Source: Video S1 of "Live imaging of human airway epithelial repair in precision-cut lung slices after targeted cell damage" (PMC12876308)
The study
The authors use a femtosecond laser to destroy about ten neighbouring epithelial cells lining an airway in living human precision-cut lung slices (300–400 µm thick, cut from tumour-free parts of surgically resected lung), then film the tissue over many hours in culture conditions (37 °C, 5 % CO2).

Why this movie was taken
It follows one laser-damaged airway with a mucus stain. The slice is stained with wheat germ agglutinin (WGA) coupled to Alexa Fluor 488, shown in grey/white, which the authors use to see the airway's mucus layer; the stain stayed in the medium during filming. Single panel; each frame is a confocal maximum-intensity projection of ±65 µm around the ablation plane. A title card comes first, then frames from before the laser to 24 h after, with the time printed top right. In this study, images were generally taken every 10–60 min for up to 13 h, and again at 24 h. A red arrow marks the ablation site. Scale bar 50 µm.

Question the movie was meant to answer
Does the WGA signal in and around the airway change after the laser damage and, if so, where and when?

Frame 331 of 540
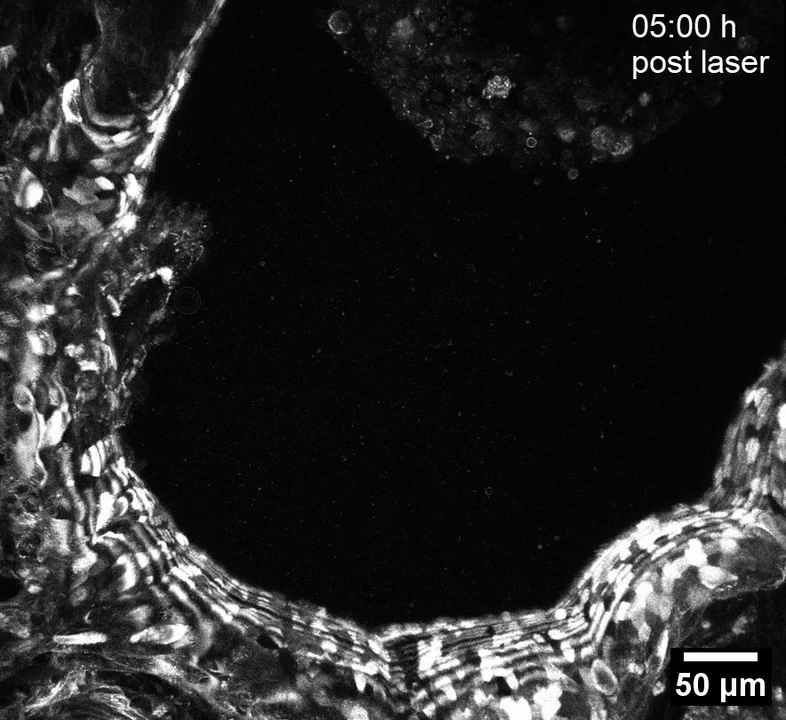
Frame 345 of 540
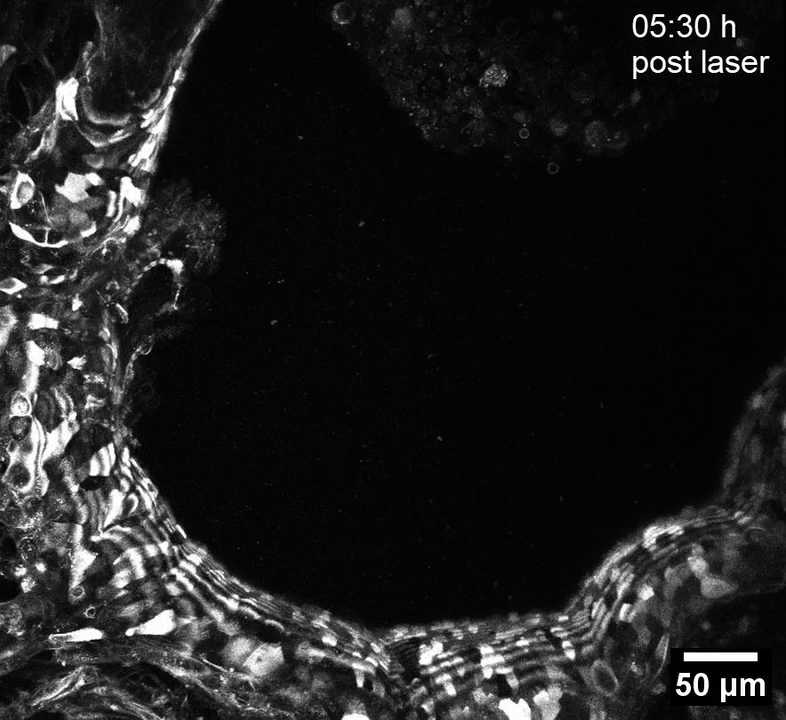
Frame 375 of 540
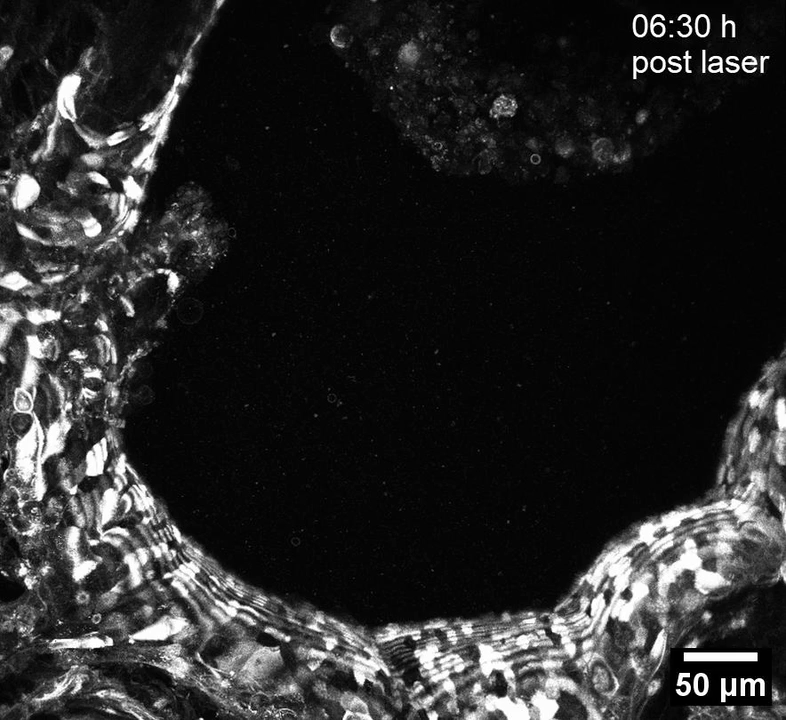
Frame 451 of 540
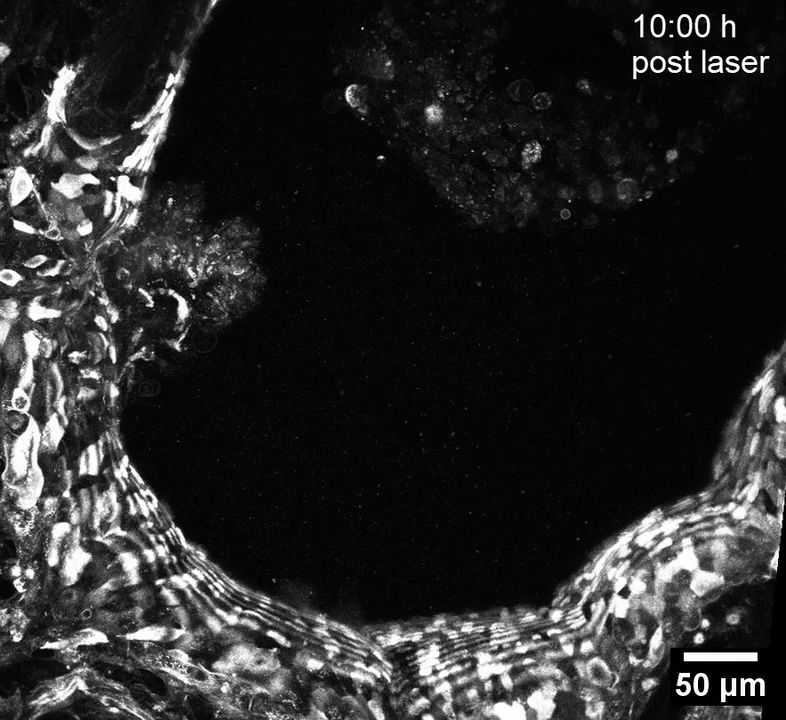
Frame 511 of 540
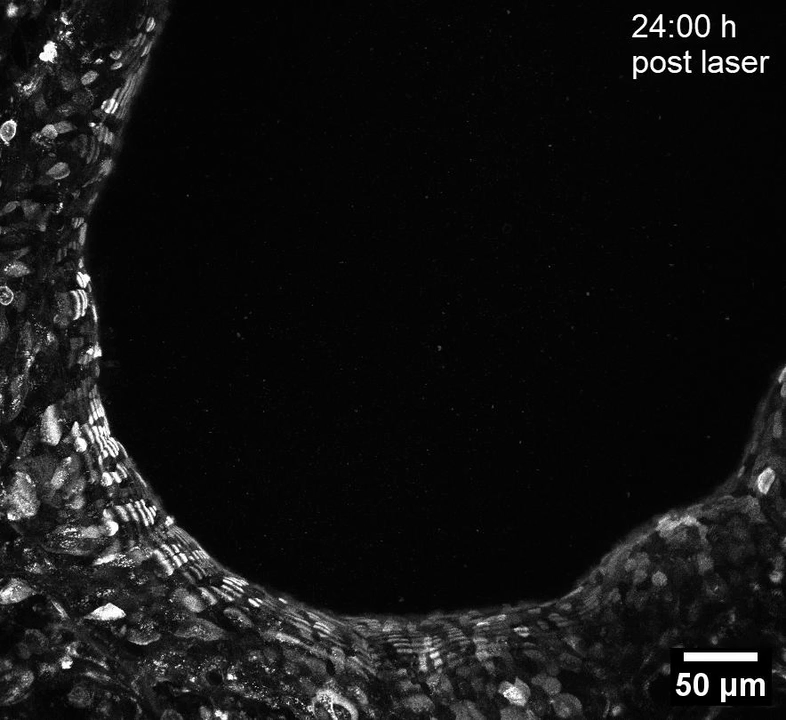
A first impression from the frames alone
A thin, smooth, finely striped edge extends past the fixed marginal cell from about 8 h, before the dead layer is gone. Seen: the ragged fringe above the marginal cell is replaced at about 8-13 h by a smooth, dim edge with fine parallel lines, roughly 30 µm long. Inference: if the stripes arise when a sloping sheet crosses stepped focal planes, stripes here mean a coherent surface spanning several planes, unlike the irregular debris. A thin, weakly labelled sheet could therefore be sliding past the old labelled margin, with a glycan coat restored later than the cells. Exposed basement membrane would look similar.

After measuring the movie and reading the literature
Striped wound edge was probably there early
A smooth, faintly striped edge beside a laser wound in one human airway at 9–13 h looks like new cells sliding over the wound, but an equally smooth edge was visible there in most images of the first 90 minutes before ragged debris hid it, and similar stripes cover the undamaged wall, as expected from imaging in 4 µm steps.

The proposal was that from about 8 h a thin epithelial sheet slides past a fixed marginal cell in the lower half of the wound, seen as a smooth striped edge replacing a ragged fringe. All evidence is one wound in one WGA movie. The decisive tests, single planes and a membrane or basement-membrane label, cannot be run from projections.

The edge is real. At 9–13 h a dim smooth strip with wall-parallel lines lies above the bright marginal cell, which hardly moves. Edge roughness is below 1 px at 4 of 4 times from 10 to 13 h, though not yet at 8 or 9 h.

It is not clearly new. The same measure gives a smooth edge before the laser and at 7 of 9 times up to 1:30, commonly 23–47 µm long, but at only 1 of 15 times from 1:40 to 8:00, when debris fringes lie over it. The first reader's refuting condition, the same surface at 10 min, is therefore met in part: a similar surface was there.

I then tested whether it is in the same place. It is not: relative to the marginal cell the late edge sits about 8.5 µm further into the lumen. That counts against identity. Intact wall moved further, 18–21 µm, and the paper reports narrowing of the lumen to about 75% at 10 h (n = 2), so contraction or tilt can account for it without a new layer. That cause is inferred.

The stripes are not specific to repair. Stacks were taken in 4 µm steps, and a projection through a sloping wall should show contour lines. Strip and intact wall both have lines before and after injury, with 2.6–2.7 µm spacing in both at 13 h. With the angle fixed to the edge, the strip has 1–2 lines early and 2–3 late, so they do resolve a little better late.

Cells could be there. In Video S2 nuclei lie beside the lower debris end from the first hour and line the bed at 8–13 h, with no rise in a rough count. Registration between the movies wanders by tens of pixels, so nuclei cannot be placed under the strip or excluded.

The paper shows the edge unmarked in Fig. 2D and presumes repair by spreading, which it did not specifically investigate. Flattened airway cells migrating beneath a covering gel are already described (PMC11150058). I favour an existing surface, hidden then seen again, at about 65%, with a new sheet at about 18%. Low interest.

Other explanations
1. Thin, weakly labelled epithelial sheet moving past the old margin (about 18%). For: the edge sits 8.5 µm more lumenward late, stripes resolve slightly better, length grows from 8 to 12 h, and nuclei line the lower bed in S2 at 8–13 h. Against: intact wall moved even more; an edge as long was smooth at 0:10 and 0:50–1:30; some nuclei are there by 0–1 h and the count does not rise. S1–S2 registration wanders from about (76,-12) to (40,-24) to (80,-20) px, as large as the strip, so nuclei cannot be placed under it.
2. Basement membrane or subepithelial matrix uncovered as debris lifts (about 14%; as a new exposure rather than a surface seen from the start). For: in the overlay many nuclei lie lumenward of the WGA edge. Against: uncertain registration, different projected depths (±65 versus ±25 µm), and the early smooth edge.
3. Focus or drift alone (about 3%). Against: fringes are directly seen to come and go.

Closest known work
Nearest: PMC11150058 (opened at passages). Cells bordering a denuded airway patch flatten and migrate at 2–3 µm/min over intact basement membrane under an exudate gel, which is shed once a new cover exists. Same: the idea of a sheet re-covering the bed below a covering layer. Differs: in vivo with plasma supply; here human slices, dead-cell layer, WGA. Left as new if the sheet were proven: only the human slice and WGA setting and possible late return of the glycan coat, neither shown here.
PMC12876308 (source, opened): same movie, repair by spreading presumed, edge not described.
PMC10514509 (opened at passages): same group's mouse airway organoids; dead cells shed into lumen, gap closed within 24 h; no lectin edge.
PMC7468155 (opened at passages): WGA labels living human airway cilia; not repair.
PMC3607850 (abstract opening in search only).

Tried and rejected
Structure-tensor coherence: crashed at 8 h and noisy, dropped. S1–S2 registration by mutual information: shift varies over time, not used to place nuclei. S2 nuclear count: 2–8, no trend; it picks some connective tissue and misses overlapping nuclei, so it is weak evidence either way, and its debris-end measure jumps for the same reason. Unshifted overlay puts nuclei in the S1 lumen; treated as misregistration. Simple claim that early and late edges are in the same place: tested and not supported, so withdrawn. Mann-Whitney values printed in a check compare time points of one wound and are not used as evidence.

